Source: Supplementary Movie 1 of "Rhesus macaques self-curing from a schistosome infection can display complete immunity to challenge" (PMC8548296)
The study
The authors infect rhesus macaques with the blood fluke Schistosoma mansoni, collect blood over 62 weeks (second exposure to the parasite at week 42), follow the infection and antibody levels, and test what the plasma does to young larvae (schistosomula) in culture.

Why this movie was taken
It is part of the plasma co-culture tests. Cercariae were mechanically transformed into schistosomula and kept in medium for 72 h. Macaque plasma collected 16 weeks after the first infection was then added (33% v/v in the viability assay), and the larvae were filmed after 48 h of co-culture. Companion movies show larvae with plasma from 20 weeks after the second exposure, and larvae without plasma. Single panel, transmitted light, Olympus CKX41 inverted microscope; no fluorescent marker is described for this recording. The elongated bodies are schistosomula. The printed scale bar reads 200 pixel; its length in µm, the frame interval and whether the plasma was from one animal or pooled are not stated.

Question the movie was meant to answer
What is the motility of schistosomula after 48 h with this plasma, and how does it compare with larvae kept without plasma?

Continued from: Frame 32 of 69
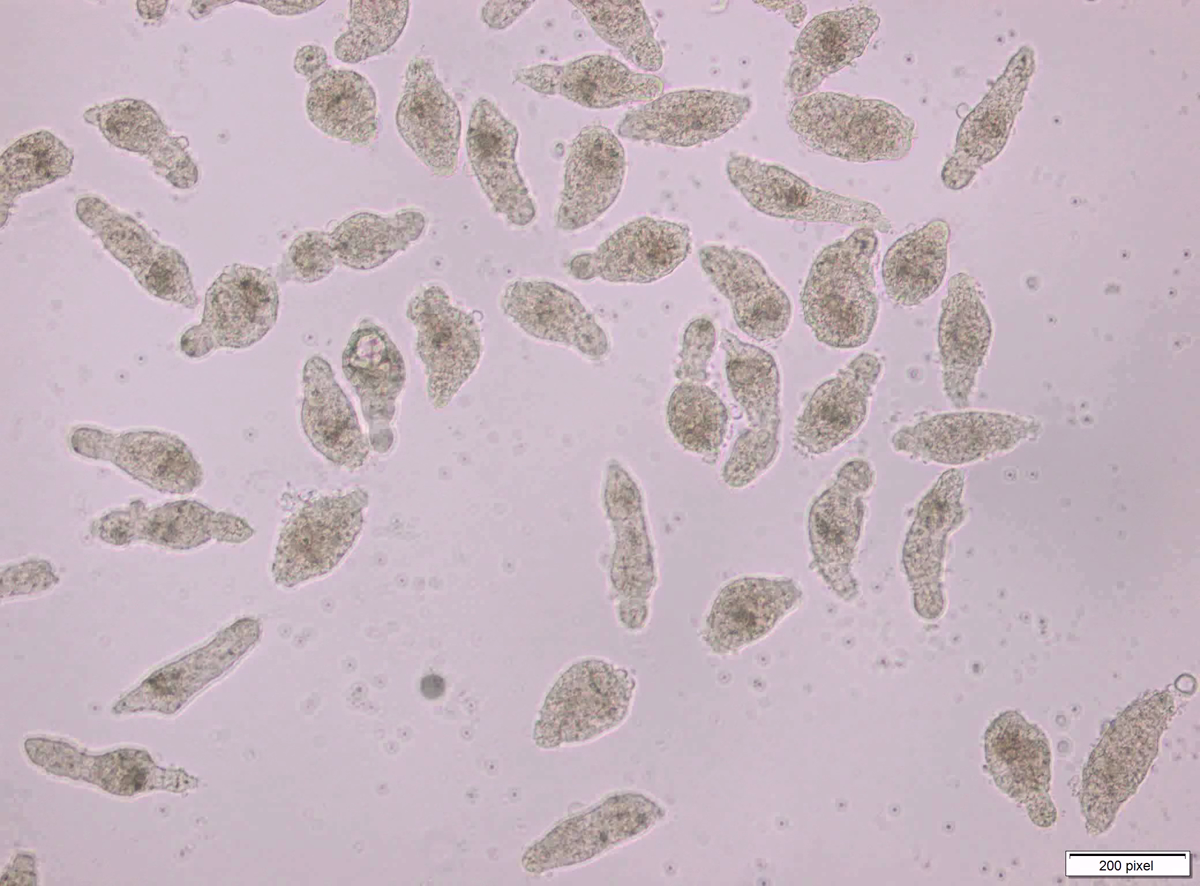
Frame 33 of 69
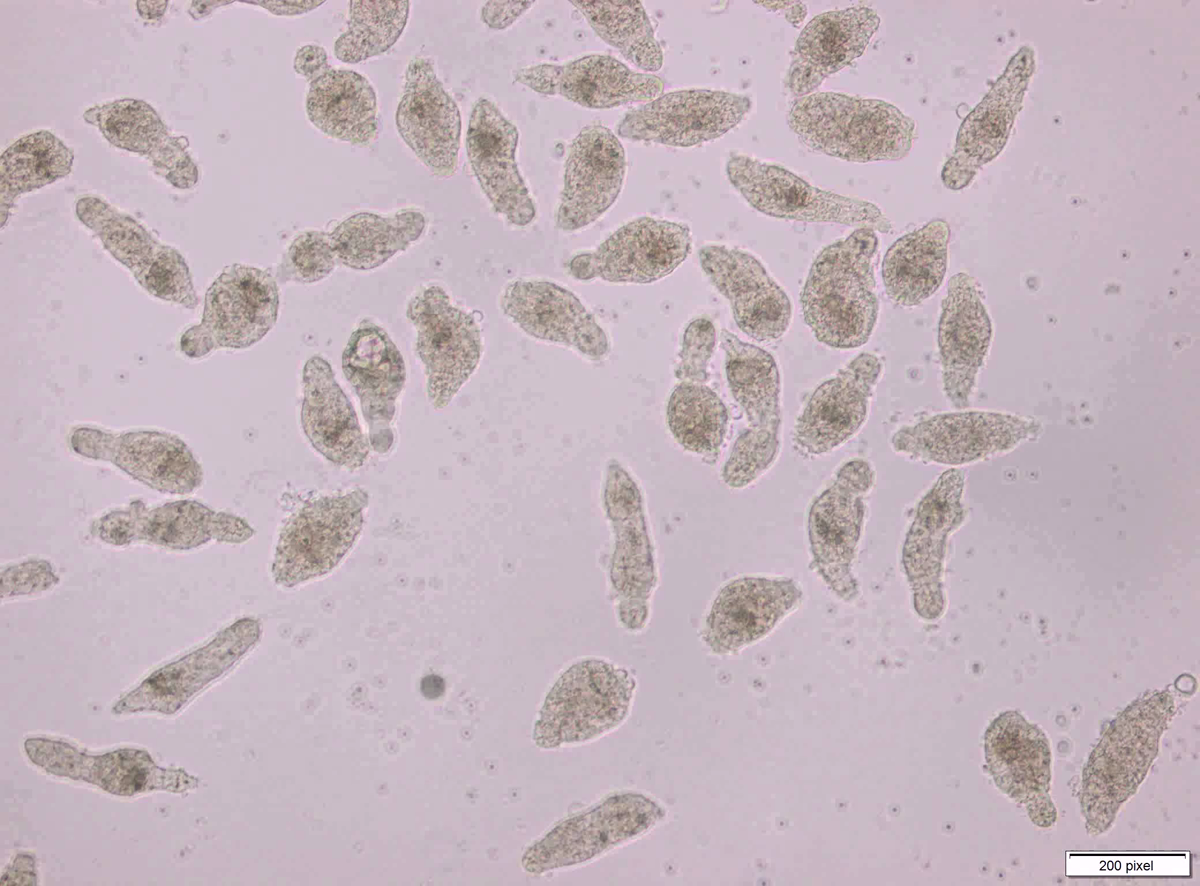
The schistosomula do not move across this single frame step: every body keeps its length, bend and waist, and the slender larva in the open area holds the same narrow end and internal markings. The edge larva pauses too, with its narrow end still extended and its middle arched. A pause of one frame in a larva that was moving shortly before shows why a single still step says little about whether muscle has failed; for the other larvae, it is their stillness over every interval so far that counts.

The dark masses inside the still bodies keep their places, and the faint particles that faded around the open-area larvae remain as indistinct as before, so nothing shows a larva stirring the medium. A short twitch that reversed completely is the main kind of movement that could have been missed. Death, paralysis and the plasma's part in either remain unresolved.

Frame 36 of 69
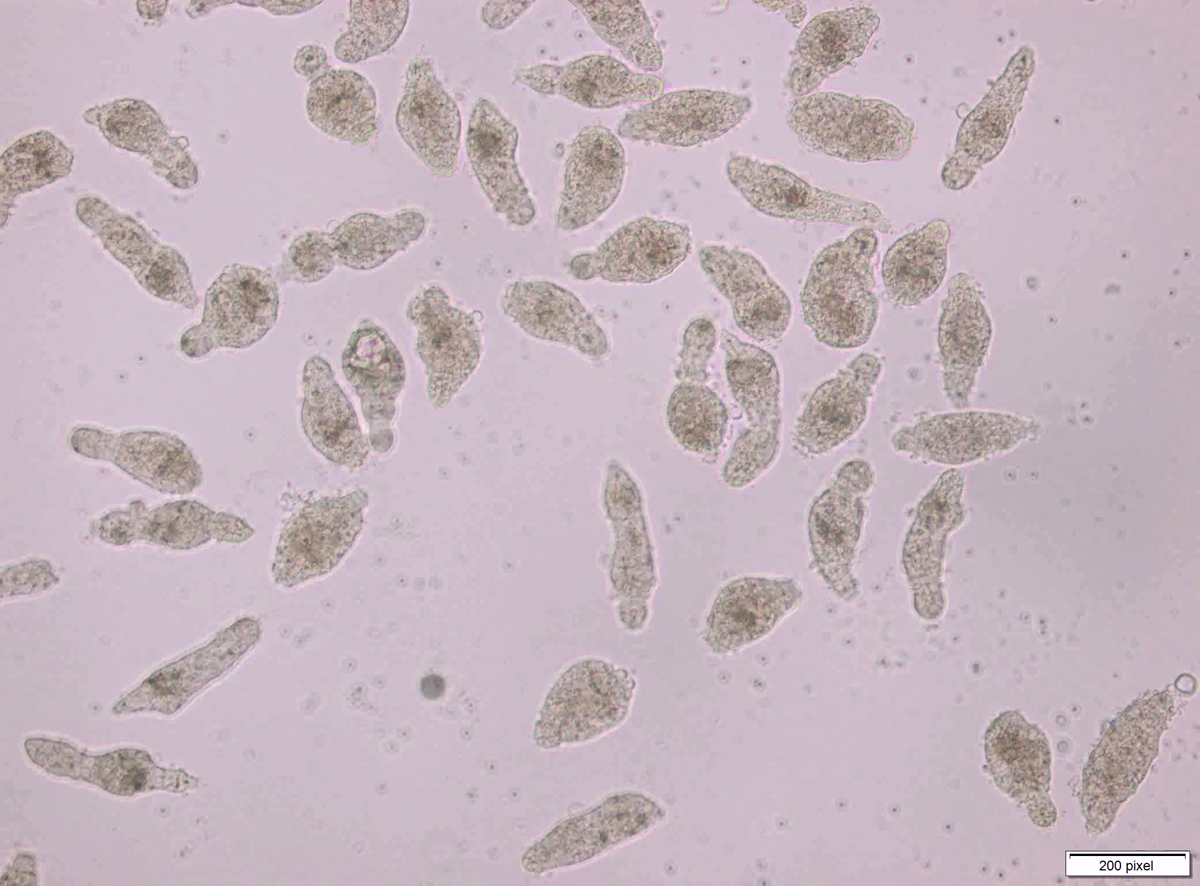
The edge larva resumes moving: its narrow end pushes a little further outward and the arched middle of its body shifts. The other schistosomula remain motionless over these three frame steps: no body shortens or bends, and no narrow end extends or retracts.

One plump larva carries a loose tuft of material at its margin, and the tuft neither sways, spreads nor comes away. Something so loosely attached might shift with a slight body-wall contraction, so its stillness adds a little to the case for inactive muscle beneath it, unless the tuft has settled onto the plate or been glued there by plasma protein. The unchanged body outline is the better evidence.

The tuft itself could be shed tegumental membrane, or an aggregate of plasma protein, possibly including antibody bound to released parasite antigen. In other work, immune serum forms precipitates around cercariae by reacting with their glycocalyx, but these larvae had 72 h in culture to lose most of that coat, and nothing here identifies the material. For the still larvae, death and paralysis remain equally open.

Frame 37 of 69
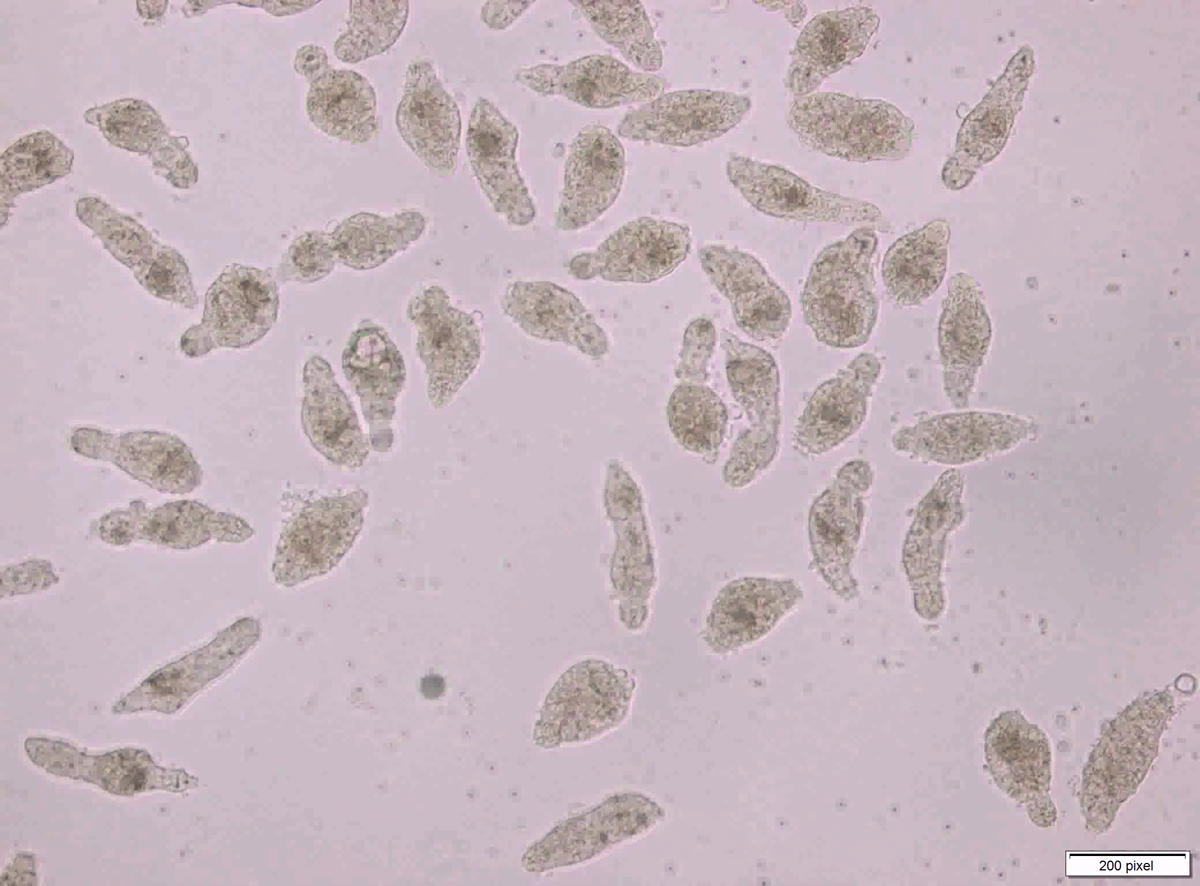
The edge larva extends its narrow end still further; the tip now lies roughly a seventh of a typical larva's length beyond where it was before the extension began. Other schistosomula do not move across this single frame step: bodies, waists and narrow ends keep their form, and the vacuolated larva still lies beside its slender neighbour with the same narrow gap. The interiors look smoother and the clear spaces less finely divided, but this coarsening affects the whole field and comes from compression, so it does not mean that granules have dispersed or vacuoles have merged.

The loose tuft on the plump larva also stays put, and the unchanged body outline beneath it fits inactive body-wall muscle. One active larva among many still ones means that whatever stopped the others did not act equally on all. Whether the still larvae are paralysed or dead, and whether plasma antibody contributed, is no clearer than before.

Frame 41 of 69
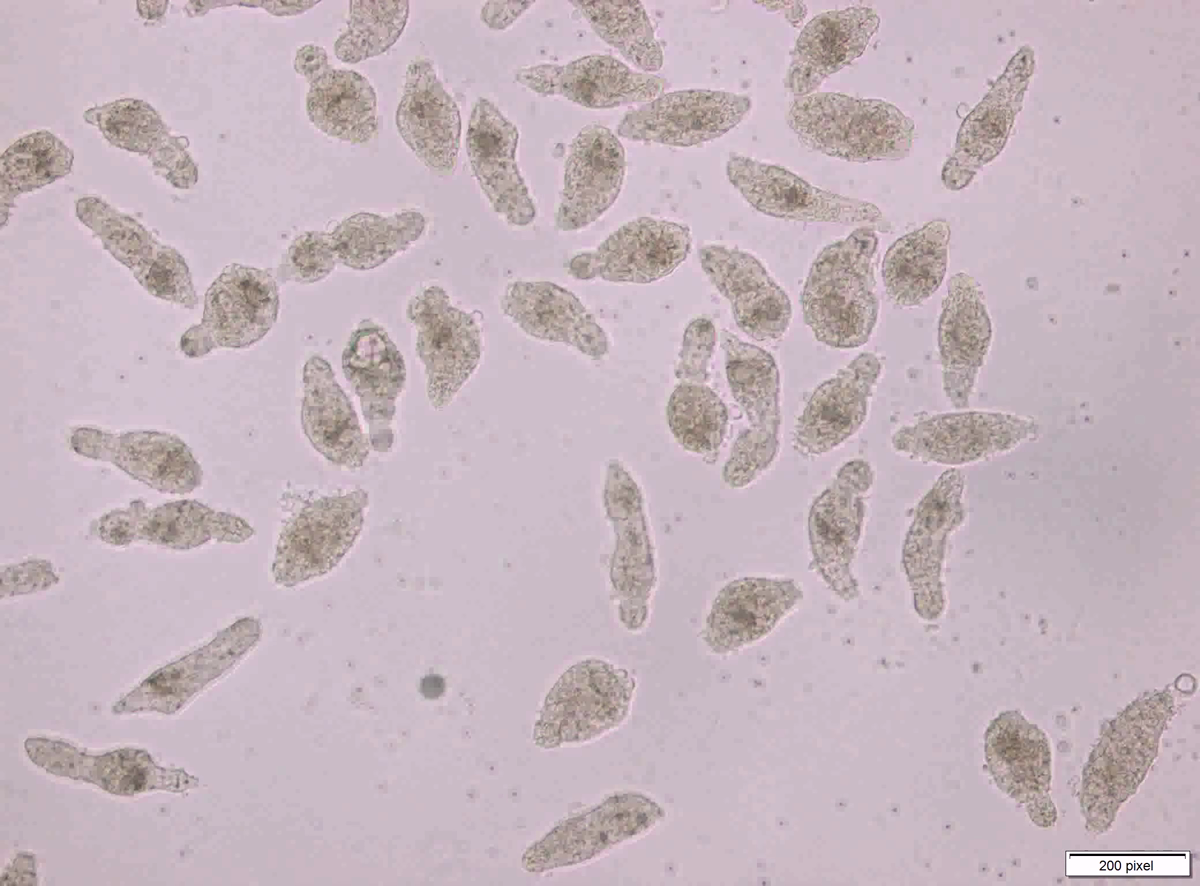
The edge larva shifts slightly, its narrow end drawing back a little. The other schistosomula remain still over these four frame steps: the larva with the long, pale, tapering end neither extends nor withdraws it, and its closely packed neighbours keep their bends, waists and dark internal masses.

Plasma should contain few or no leukocytes, which narrows the possible immune causes. In other work, antibody often kills schistosomula by recruiting eosinophils or other effector cells, and I see no clear layer of such cells on these larvae. If antibody stopped them, it more probably acted directly at the tegument or through complement.

A non-immune cause is also possible: if the blood was collected in a calcium chelator such as EDTA, carry-over could weaken calcium-dependent muscle contraction and block complement. The anticoagulant is not stated, and one larva still moving in the same medium argues against a complete block of contraction. Larvae without plasma test for a plasma effect, but separating antibody from other plasma components would also need pre-infection plasma or purified antibody.

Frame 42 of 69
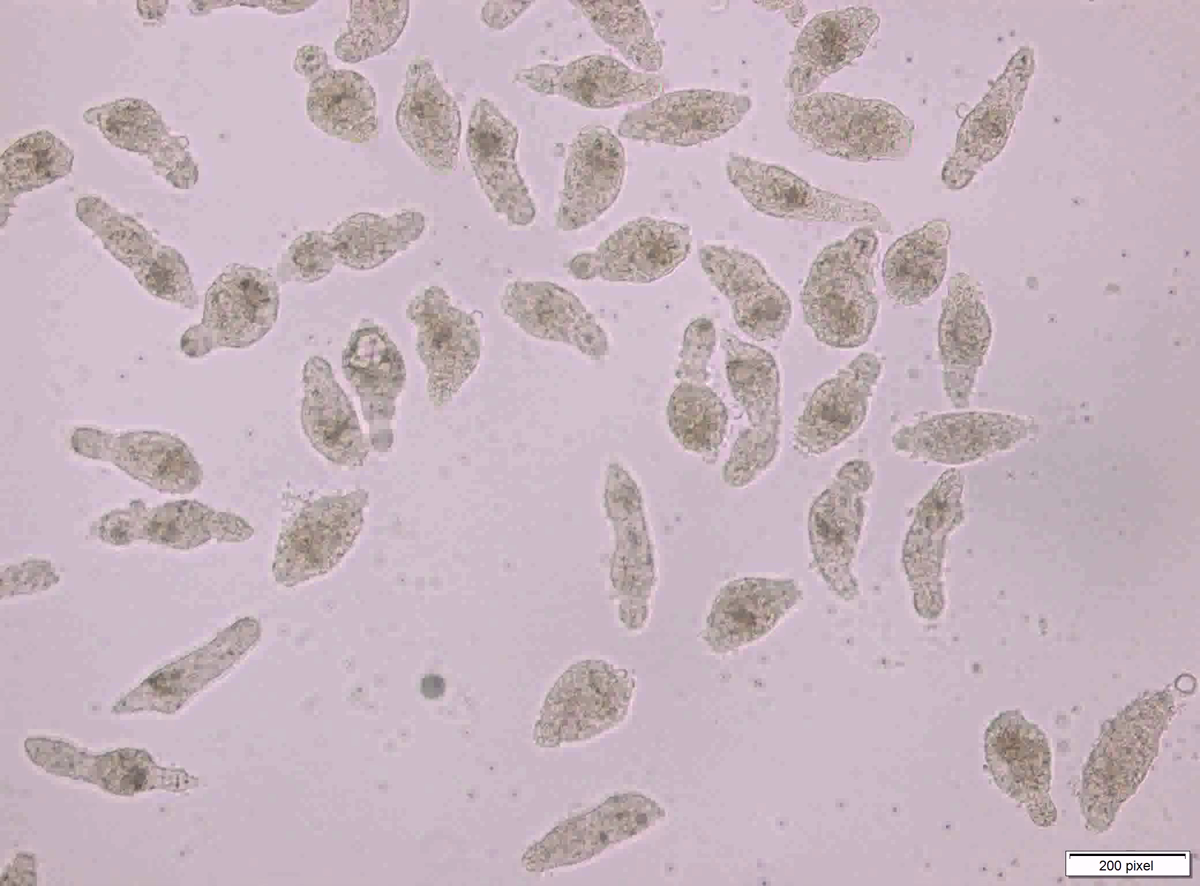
The edge larva draws its narrow end back and its whole visible flank rises toward the field edge, so extension has given way to partial withdrawal, as expected from opposing muscle layers rather than from one-way drift. Part of the change may have built up since the last compression refresh.

The other schistosomula do not move across this single frame step: no body shortens or bends, waists hold, and the vacuolated larva and its slender neighbour keep the same gap along their flanks. Their body-wall muscle therefore still looks inactive.

Beside the vacuolated larva, a plump larva carries a small, thin-rimmed, loop-like structure at its margin, possibly a tegumental bleb. Its rim looks less complete now, but its position and size are unchanged, and fine texture has altered across the whole field through compression, so I would not read this as a bleb bursting. The clear spaces in the vacuolated larva likewise keep their arrangement, with no sign that they are swelling or draining. For the still larvae, death, paralysis and the responsible plasma component, if any, remain unresolved.

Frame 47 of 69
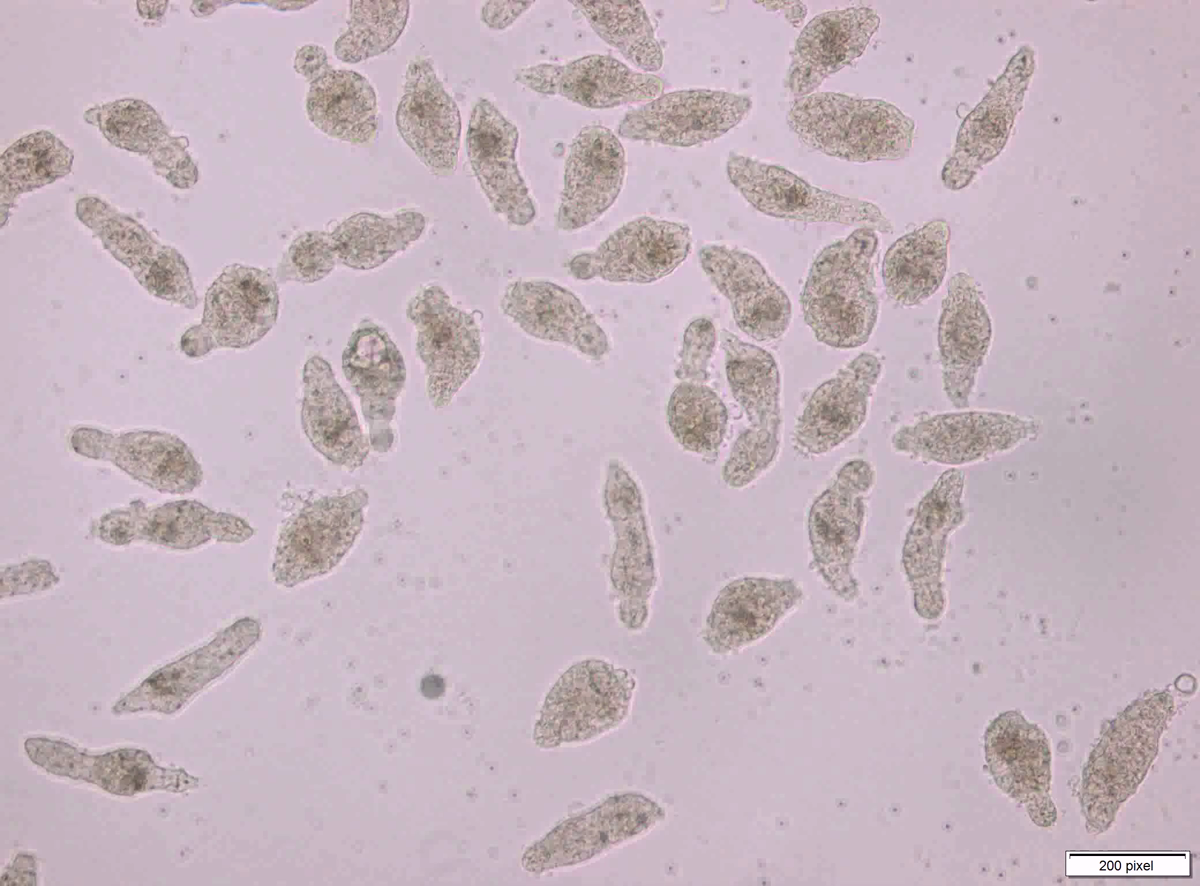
The edge larva keeps moving: the middle of its body has almost left view, and its narrow end is drawn back slightly. The other schistosomula stay motionless over these five frame steps: bodies, waists and narrow ends hold their form, and the dark internal masses do not shift. A compression refresh has sharpened the granules and margins, so the crisper texture is not new tegument damage. The small loop on the plump larva beside the vacuolated one is still in place, which fits a structure that had not burst, and the clear spaces in the vacuolated larva keep their arrangement.

Immobility together with a granular appearance is scored as death in some schistosomulum assays (PMC11588701), and many larvae here show both. That makes death somewhat more likely than simple paralysis for the most granular bodies, although drug-treated schistosomula can be dark and granular yet still motile (PMC2910722). The smoother, slender larvae are just as still and could be alive but inactive. A membrane-exclusion dye such as propidium iodide would test whether the tegument still forms a barrier; transmitted light cannot, and it does not identify the plasma component involved, if any.

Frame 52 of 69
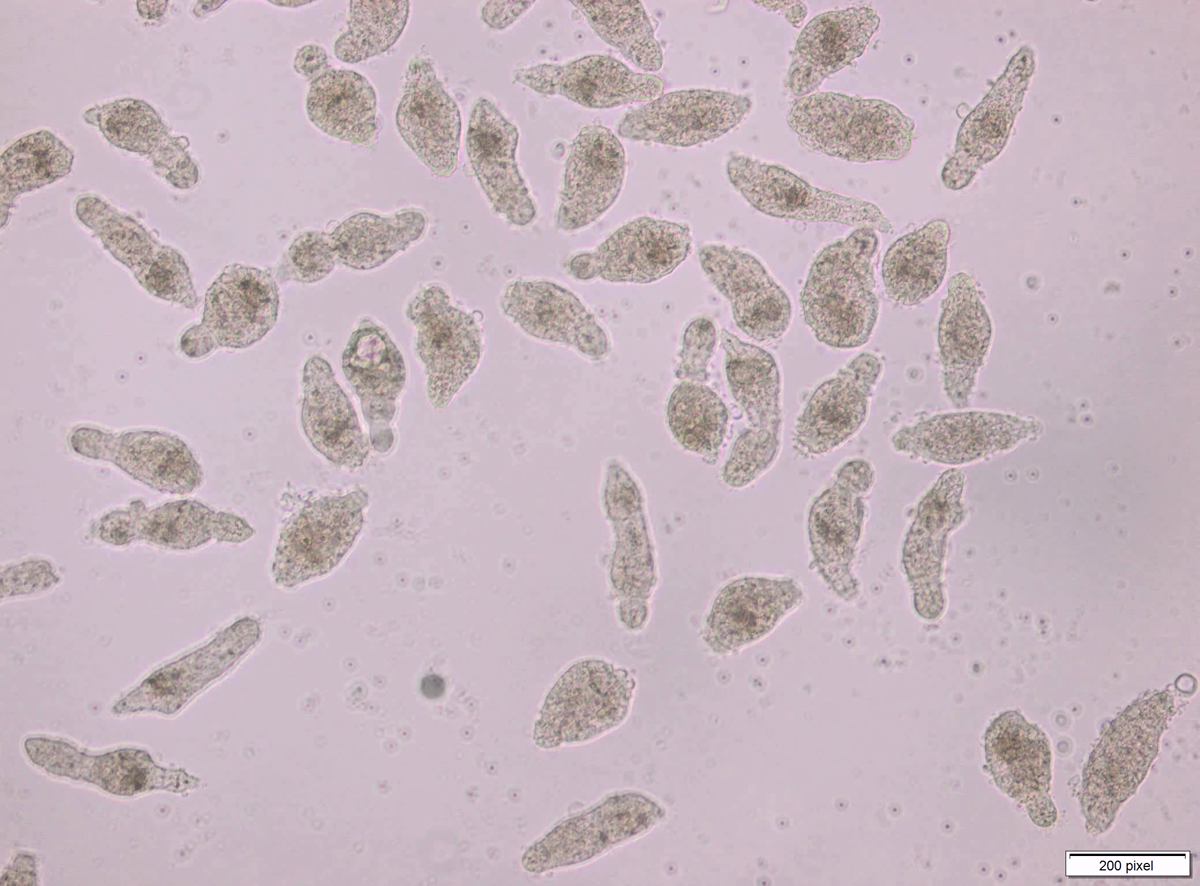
The edge larva bends further: its middle leaves the field completely, so that its narrow end and plump part now show as two separate pieces, and the plump part recedes while the narrow end points in obliquely. The other schistosomula do not move over these five frame steps. The knob-ended larva lying against its curved neighbour keeps its waist, and the small vesicle between the two neither enlarges nor detaches, so their body-wall muscle still looks inactive and the surface shows no new damage.

The larvae's age bears on the possible cause. They are about five days past transformation, and in other work newly transformed schistosomula become resistant to killing by complement in non-immune human serum within about two hours (PMC11588701). If plasma antibody or complement stopped these larvae, that protection was probably incomplete, or rhesus plasma contains something it does not cover: in other work, serum from rhesus macaques never infected with schistosomes strongly impaired survival of young schistosomula (PMC8103320). Many bodies are also plump rather than elongated like lung-stage larvae, which could reflect slow development in culture or later swelling. Neither is established here, and death, paralysis and the plasma's role remain open.

